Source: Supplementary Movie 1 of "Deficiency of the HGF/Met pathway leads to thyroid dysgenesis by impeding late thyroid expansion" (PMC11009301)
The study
The authors screened chemically mutagenised zebrafish for abnormal thyroids and recovered lines carrying mutations in hgfa or met. They film the thyroid in living embryos and use inhibitors, rescue experiments, cultured cells and mice to ask what this signalling does in thyroid development.

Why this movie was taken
It is the wild-type reference for companion films of hgfa and met mutant embryos. The embryo carries the tg:GFP transgene (thyroglobulin promoter), so green marks the thyroid; other tissues are unlabelled and appear black. Single panel, ventral view, anterior to the left. Filming began at 56 hours post-fertilisation. The supplement says it covers 16 h, but the printed clock (bottom right) runs from 0 to about 17 h; with 69 frames that is roughly 15 min per frame, if evenly spaced. Scale bar 30 µm.

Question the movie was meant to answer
What happens to the shape, size and position of the thyroid in a normal embryo over this period?

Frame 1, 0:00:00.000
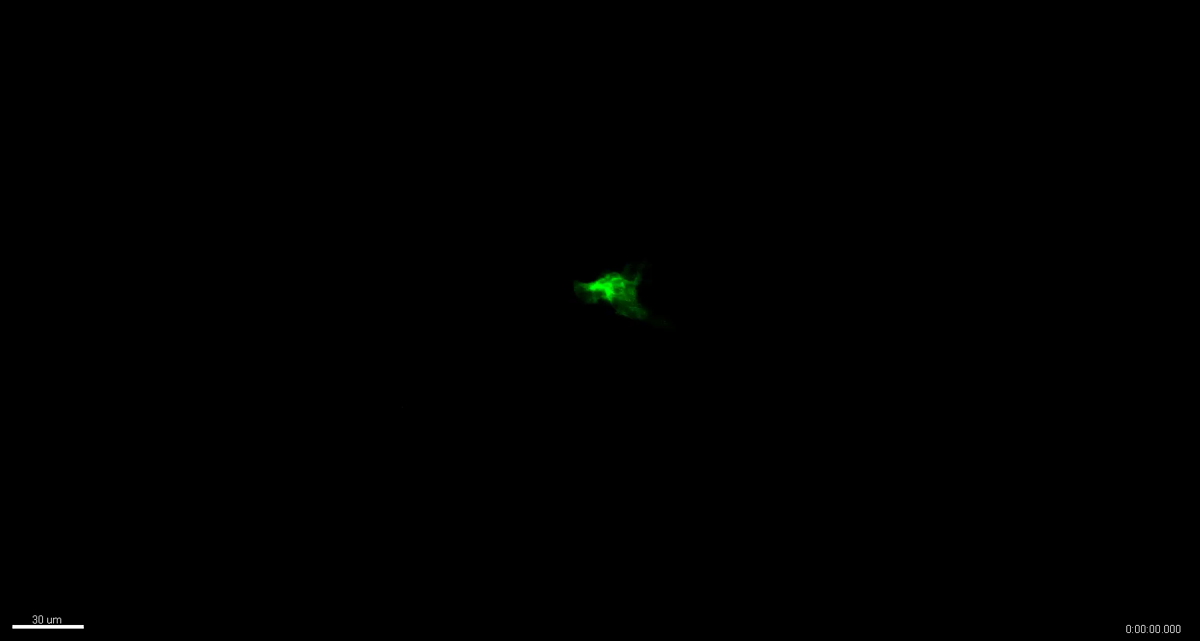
The thyroid here is a small cluster of differentiated epithelial cells whose active thyroglobulin promoter drives GFP. Thyroglobulin is the protein from which thyroid hormone is made, in follicles where epithelial cells surround a lumen. In zebrafish generally, thyroid precursors arise in the ventral pharyngeal endoderm, bud off and settle near the cardiac outflow tract. The gland then extends along the ventral pharyngeal midline, close to the hypobranchial artery, as a loose row of follicles. The vessels, heart and mesenchyme that may guide this are unlabelled here.

Hgf is a secreted ligand that activates the receptor tyrosine kinase Met; in other epithelia this can loosen cell contacts and promote motility. This wild-type embryo shows the normal behaviour against which loss of hgfa or met can be judged.

At 56 hpf the thyroid is still one compact mass, with its main body only about 30 µm across, so a row of follicles has not yet formed. It is already irregular, tapering anteriorly, with two faint extensions diverging posteriorly. These may be cell protrusions or cells spread against neighbouring tissue; a single frame cannot show whether they are moving. GFP is strongest in the centre and anteriorly, through higher reporter levels or overlapping cells, and no lumen can be identified with confidence.

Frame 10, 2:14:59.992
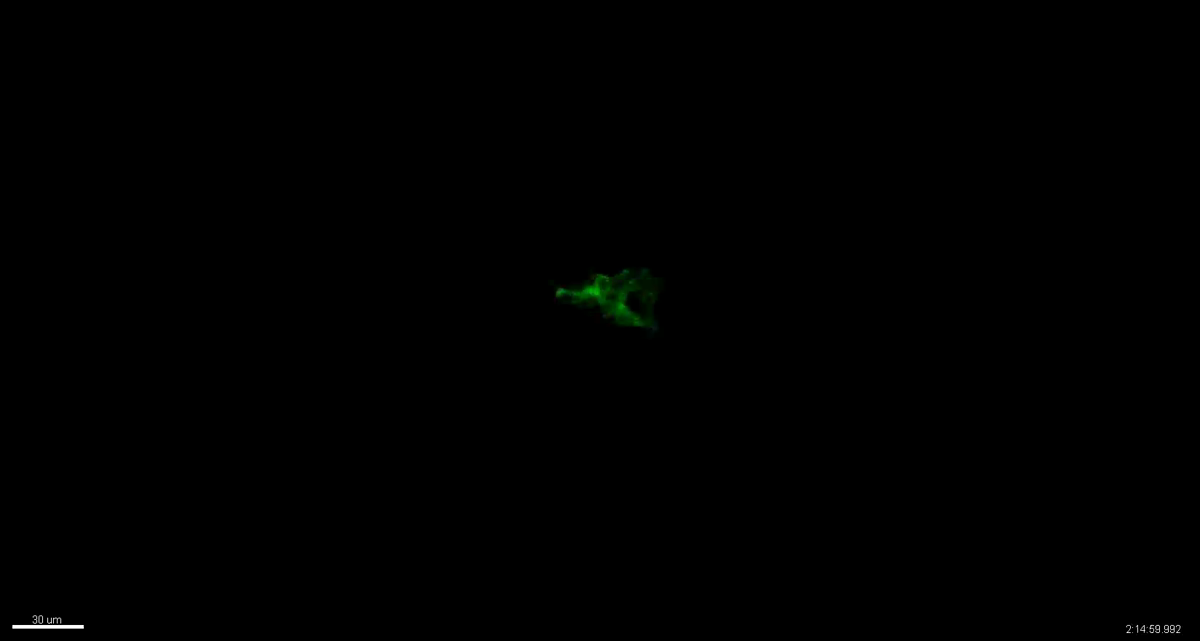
The thyroid cells are spreading out of their compact cluster while staying connected, so the gland lengthens along the anterior-posterior axis. The anterior end narrows into a process with a small bright tip, which ends about 8 µm further forward. About 5 µm of that comes in the first 15 min, when the whole gland shifts forward as a unit, probably because the embryo settles. After that shift the tip gains only 2-3 µm, and most of the lengthening, from about 31 to 43 µm, comes from the arms filling out behind. Cells probably achieve this by protrusion and rearrangement. Division is unlikely to explain such quick reshaping, and whether Met signalling drives it cannot be judged here.

Posteriorly, the second arm fills out until, by about 2 h, labelled cells or their processes close around a dark gap about 10 µm long. Because the gap began as an open notch between the arms, it is more likely a space around unlabelled tissue, perhaps a vessel, than a follicle lumen.

The brightest GFP fades clearly, especially in the centre, but the gland's summed signal falls by only about 15%. That fits overlapping cells thinning out; bleaching could contribute, so this need not mean lower thyroglobulin promoter activity.

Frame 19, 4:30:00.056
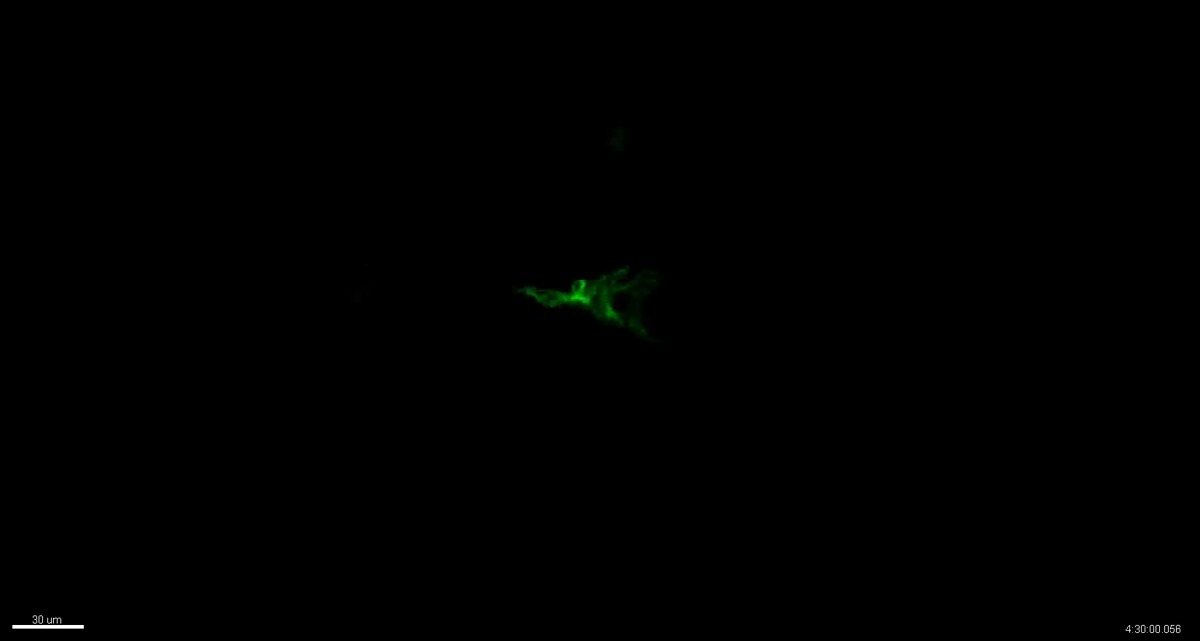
The thyroid's anterior cells carry the elongation, stretching the gland from about 43 to 60-65 µm while its posterior limit stays nearly fixed. The leading tip advances about 17 µm, almost all between 2:30 and 3:45, then stalls; about 5 µm of this is shared by the main body. A burst followed by a pause would fit protrusive cells pulling out a connected chain, though stretching by neighbouring tissue remains possible. The burst may be less abrupt than it looks, because the thin leading thread first shows at 3:00, when the compressed video refreshes fine detail across the whole gland. The blunt tip has become a thin, wavy process, so these cells have probably elongated, but they remain joined to the main cluster.

Behind this process, GFP outlines a small ring about 5 µm across. It could be one cell curled around a dark nucleus, or an early lumen; this view cannot tell.

The posterior arms still straddle the dark gap, and its faint posterior border varies, further favouring unlabelled tissue over a lumen. The sudden sharpening at 3:00 is therefore no sign of cells changing, and the earlier loss of peak brightness is only weak evidence for cells thinning out.

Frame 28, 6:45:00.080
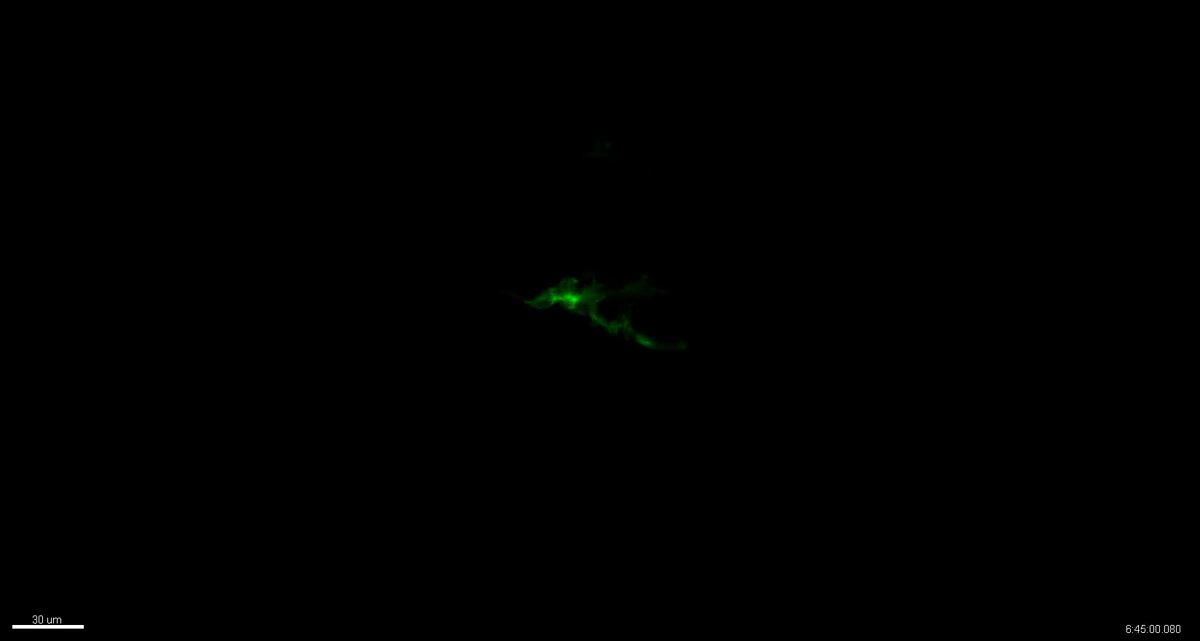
The thyroid now lengthens from its posterior end, whose limit had stayed nearly fixed until now. One arm shows a faint process reaching about 13-15 µm backward. It first appears at 6:00, when the video's fine detail is refreshed, so its growth may have begun earlier unseen. GFP fills it by 6:30, and the tip then stops advancing. A thin extension that later brightens suggests that a protrusion leads and cell body follows, although cells shifting into focus could look similar.

Within the same arm, beside the dark gap, a cell is outlined at 6:15 as a ring about 10 µm across; by 6:30 it has collapsed into an irregular clump. It was probably one cell briefly rounded or seen around its dark interior, and it did not last as a lumen would. The arm then narrows into a beaded chain, probably cells strung out end to end while still touching.

Anteriorly, the brighter cells seem to draw back a few micrometres, leaving only a faint thread ahead of them, but summed GFP also falls by about a fifth, so dimming may exaggerate this. The labelled span reaches about 70 µm.

The labelled bridge behind the dark gap thins into strands and largely disappears, reopening the gap posteriorly, as expected for a space between arms and not for a sealed follicle lumen. The smaller ring noted earlier becomes indistinct after about 5:15.

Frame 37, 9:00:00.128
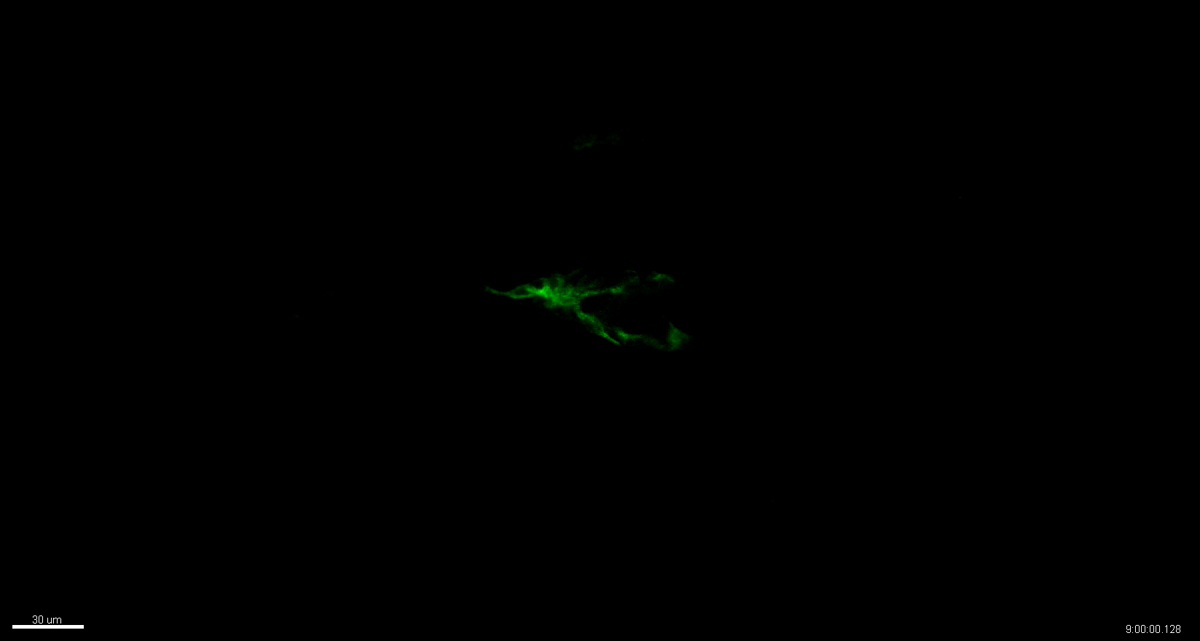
The thyroid cells are now rearranging within a gland whose outer limits barely change, drawing the compact cluster into thin strands. The posterior arm carrying the chain thins, and between about 8:00 and 8:30 its middle resolves into two slender, pointed segments lying side by side where they meet. These are probably elongated cells overlapping at their ends, perhaps sliding past each other while still in contact. At its posterior tip the terminal cell broadens into a fan, as a spreading cell would, but advances little. By 9:00 one corner of the fan is drawn into a point aimed at the opposite arm. That arm reaches perhaps 4 µm further back, and the gap between them stays open posteriorly.

Anteriorly, the brighter cells creep about 5 µm forward along the thread. The thread's jump into view at 9:00 coincides with a refresh of fine detail throughout the gland in the compressed video, so it was probably there before; the apparent anterior retraction noted earlier may also have been partly a loss of faint detail. The sharper view shows fine lateral processes on the central cells, consistent with protrusive behaviour, and no clear follicle lumen.

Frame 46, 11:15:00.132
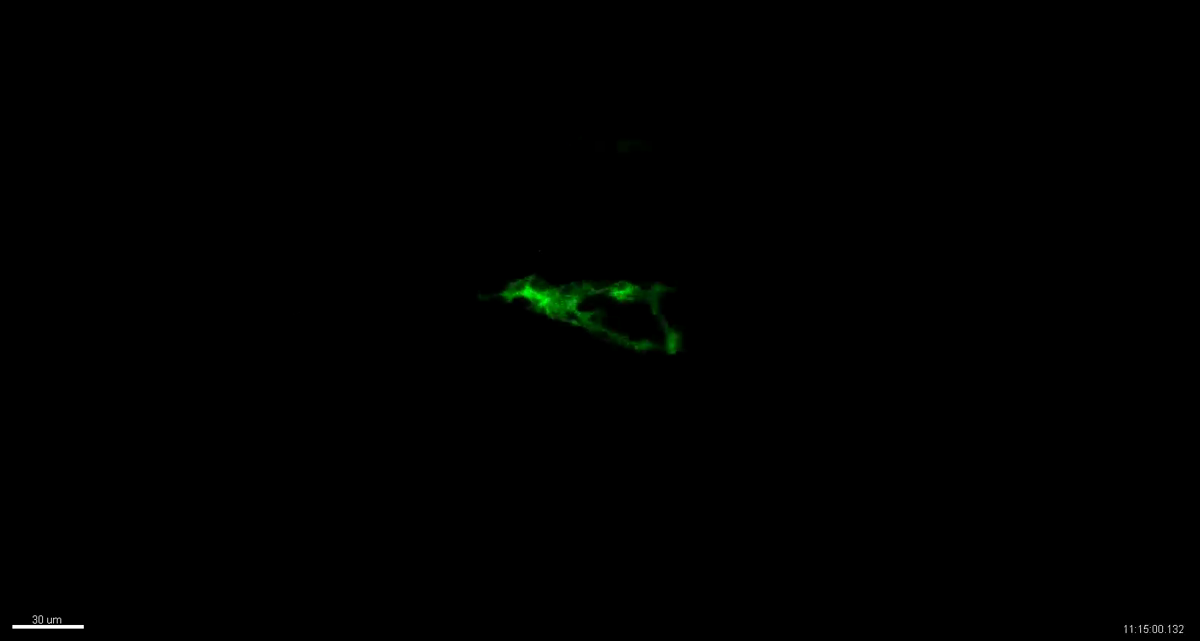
The thyroid's two posterior arms now reconnect, as the terminal cell of one arm bridges across to the other. Its fan extends a thin process toward the opposite arm, nearly reaches it by 10:00 and joins it by about 10:30. From 10:45 the link also thickens at the opposite arm's end, so cells on both sides may contribute. The progressive growth favours protrusion and adhesion over a simple focus shift, although a mere overlap in depth cannot be excluded. The enclosed gap, roughly 35-40 µm long, is far too large for a nascent follicle lumen and probably still holds unlabelled tissue. Because the earlier bridge dissolved, this link may also be temporary.

The gland's summed GFP nearly doubles, mostly between 10:00 and 11:00. Reporter accumulating from a still active thyroglobulin promoter is a likely cause, though cells coming into focus or a change in display could contribute.

Anteriorly, the faint tip gains only about 3 µm, while the broad cell mass fills some 4-7 µm of the narrow process behind it. Cell bodies may follow protrusions here too, although brightening also makes the mass look larger. The arms become more continuous, with a bright clump on one, probably from cells gathering or overlapping. The gland's overall length is nearly unchanged, so cells are redistributing within its span.

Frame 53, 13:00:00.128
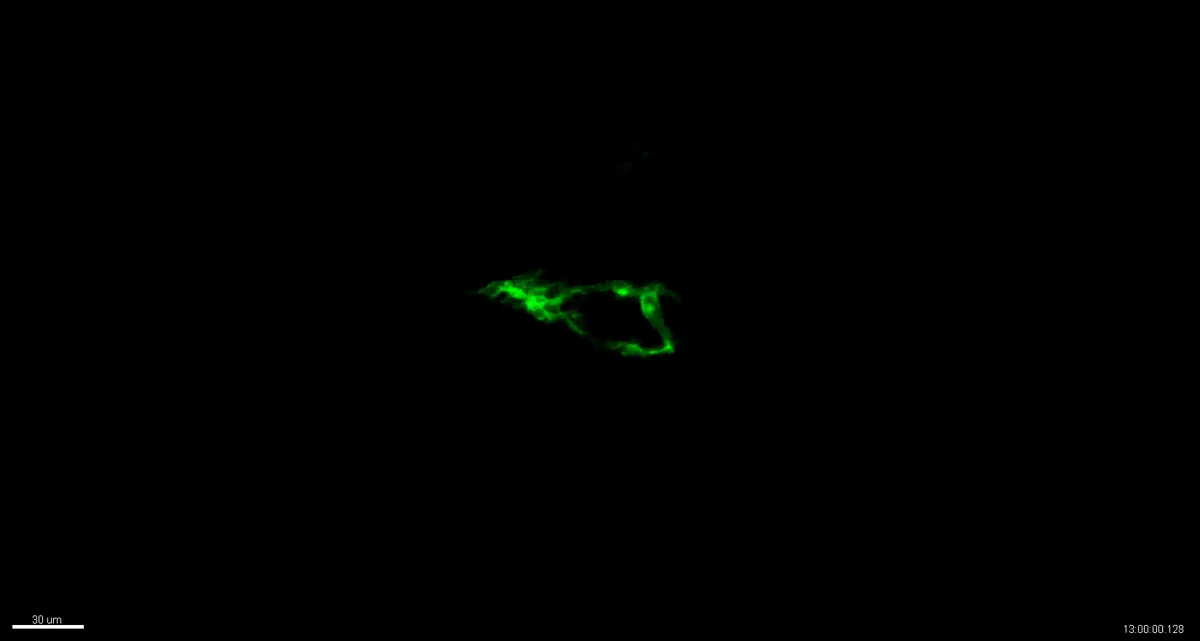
The thyroid's posterior arms are consolidating their link, and most of the added material lies near the arm that the bridging process reached. At 11:30 the bridge is thick there and still narrow in the middle, while the posterior corner keeps its bulk. From 12:00 the bridge is a broad band up to about 7 µm wide with a compact, nucleus-sized bright body. At 12:00 it looks like two segments meeting end to end near this body, one from each arm. The upper part's share of the gland's GFP roughly triples by 13:00, whereas the corner's share hardly falls, although the corner narrows to a sharp bend. The body could therefore belong to a cell entering from the opposite arm, or to the original bridging cell moving into its own protrusion; the movie does not decide between them.

The posterior arm that runs from the main cluster to this corner meanwhile thins midway and is nearly broken by 13:00. Its cells may be stretching apart or leaving the focal plane, since thin strands are still detectable at 12:30-12:45. The chain may therefore be losing one connection as it strengthens another.

Anteriorly, the broad cell front creeps forward another 4-7 µm as a ragged, many-pointed edge, suggesting several protrusive cells; a few micrometres of this are shared by the gland as a whole. Summed GFP keeps rising.

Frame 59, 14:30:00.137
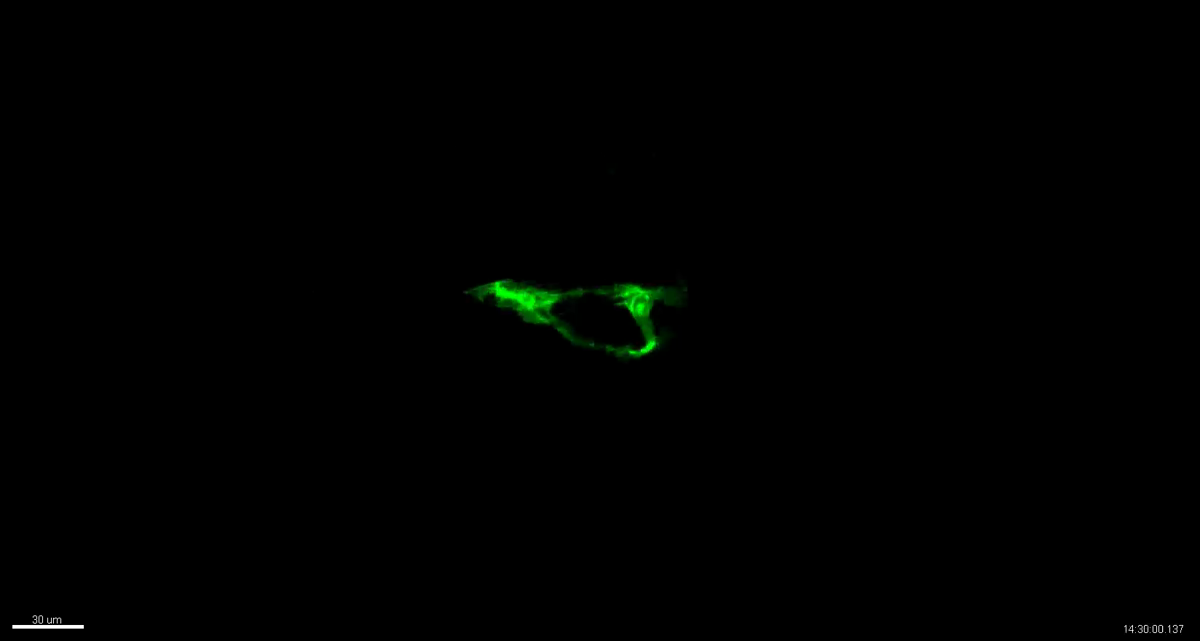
The thyroid's cell ring is being reinforced, with the chain along the thinned arm becoming continuous again. GFP fills the near-break by 13:45 and stays there through 14:30, so the earlier suggestion that this connection was being lost now looks wrong. The fill is too sudden to separate cells closing up from strands returning to focus.

At the posterior bend, the corner cell thickens and moves forward by about 7 µm. The anterior cells, the bridge and the opposite arm move the same way by about 3-5 µm, so much of this is a shift of the whole gland or of the tissue around it; only the remaining 2-4 µm suggests local contraction or crawling. The opposite arm's faint posterior process runs against this shift, broadening and gaining a few micrometres backward, so a cell there is probably extending. The enclosed gap keeps a length of about 38 µm and stays open.

Where the bridge meets the opposite arm, a rounded, ring-like body about 8-10 µm across persists. It could be one cell around a dim nucleus or a very early follicle; without a lumen or junction marker this remains open. Anteriorly, cells fill the narrow process while its tip shows no gain beyond the common shift.

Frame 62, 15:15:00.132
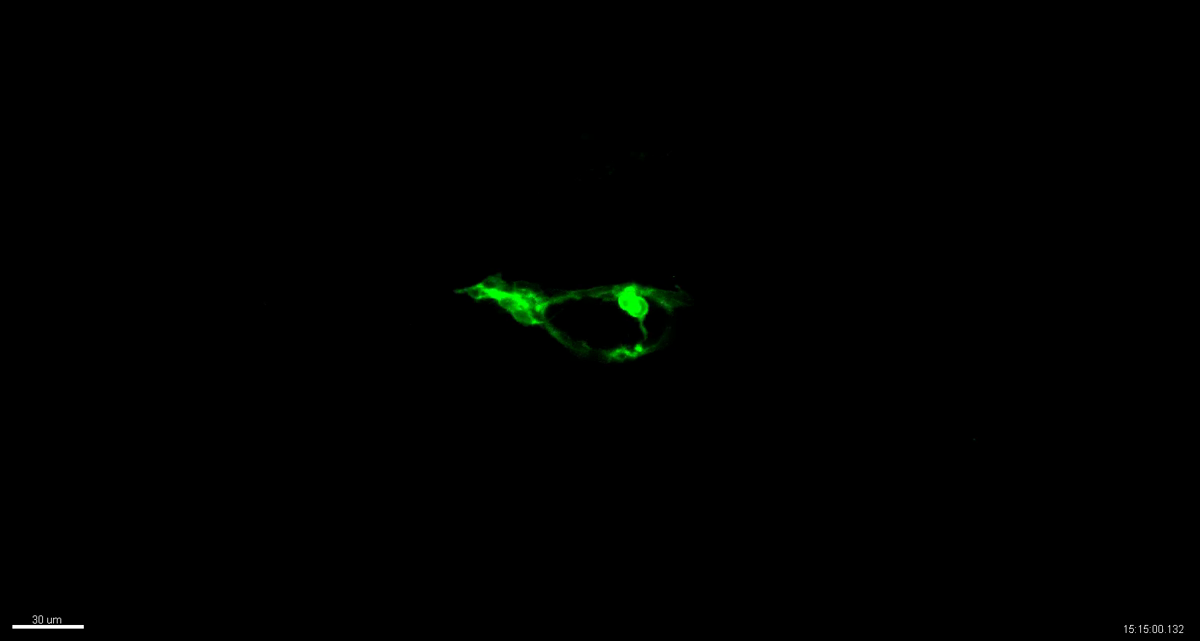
The cell bridging the two posterior arms abruptly rounds up, probably to divide. At 14:45 it is still a wedge tapering to the posterior bend; by 15:00 it is a bright sphere about 11 µm across, trailing a thin thread like the retraction fibres many epithelial cells leave when they enter mitosis. By 15:15 the sphere has become two overlapping lobes, as in early daughter cells, and the thread looks nearly detached from the bend. A dying cell can also round, brighten and break up, so the next frames must show whether both lobes survive and respread. The higher GFP fits the cell compacting, not a sudden promoter response.

The ring-like body described earlier was therefore probably this one cell, not an early follicle, and the bridge was less secure than I suggested. A faint process behind it still curves between the arms, so the gap is not fully reopened.

Elsewhere, cell outlines look sharper at 15:00 because the compressed video refreshes its fine detail then, so the anterior tip's roughly 4 µm gain may be partly better rendering.

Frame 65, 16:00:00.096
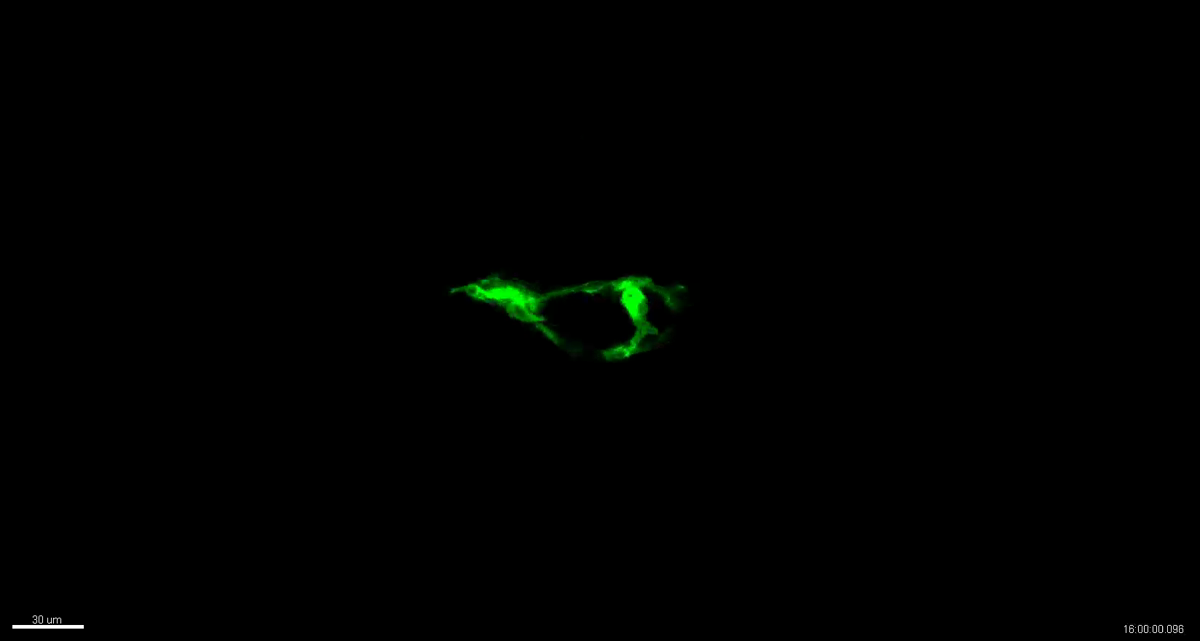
The bridging cell has most likely divided, and its daughters are respreading to rebuild the link between the posterior arms. The two-lobed body does not fragment: by 15:30 it lengthens, and the hair-thin thread below it becomes a band several micrometres wide, reaching the cells at the posterior bend. Rounding, splitting and respreading within about 45 minutes fit mitosis much better than death, although without a chromatin marker this remains an inference. In other cell types, daughters often respread along retraction fibres, and that probably happens here; the thread I called nearly detached may have preserved the path. At 15:45 a dimmer oval beside the brighter body could be the second daughter. By 16:00 the band also bears a short posterior protrusion.

The arm from the main cluster to the bend fades midway, leaving a nearly dark stretch by 16:00. Since a similar near-break refilled earlier, cells stretching thin or leaving focus cannot be separated from true separation. The anterior tip gains only about 2 µm.

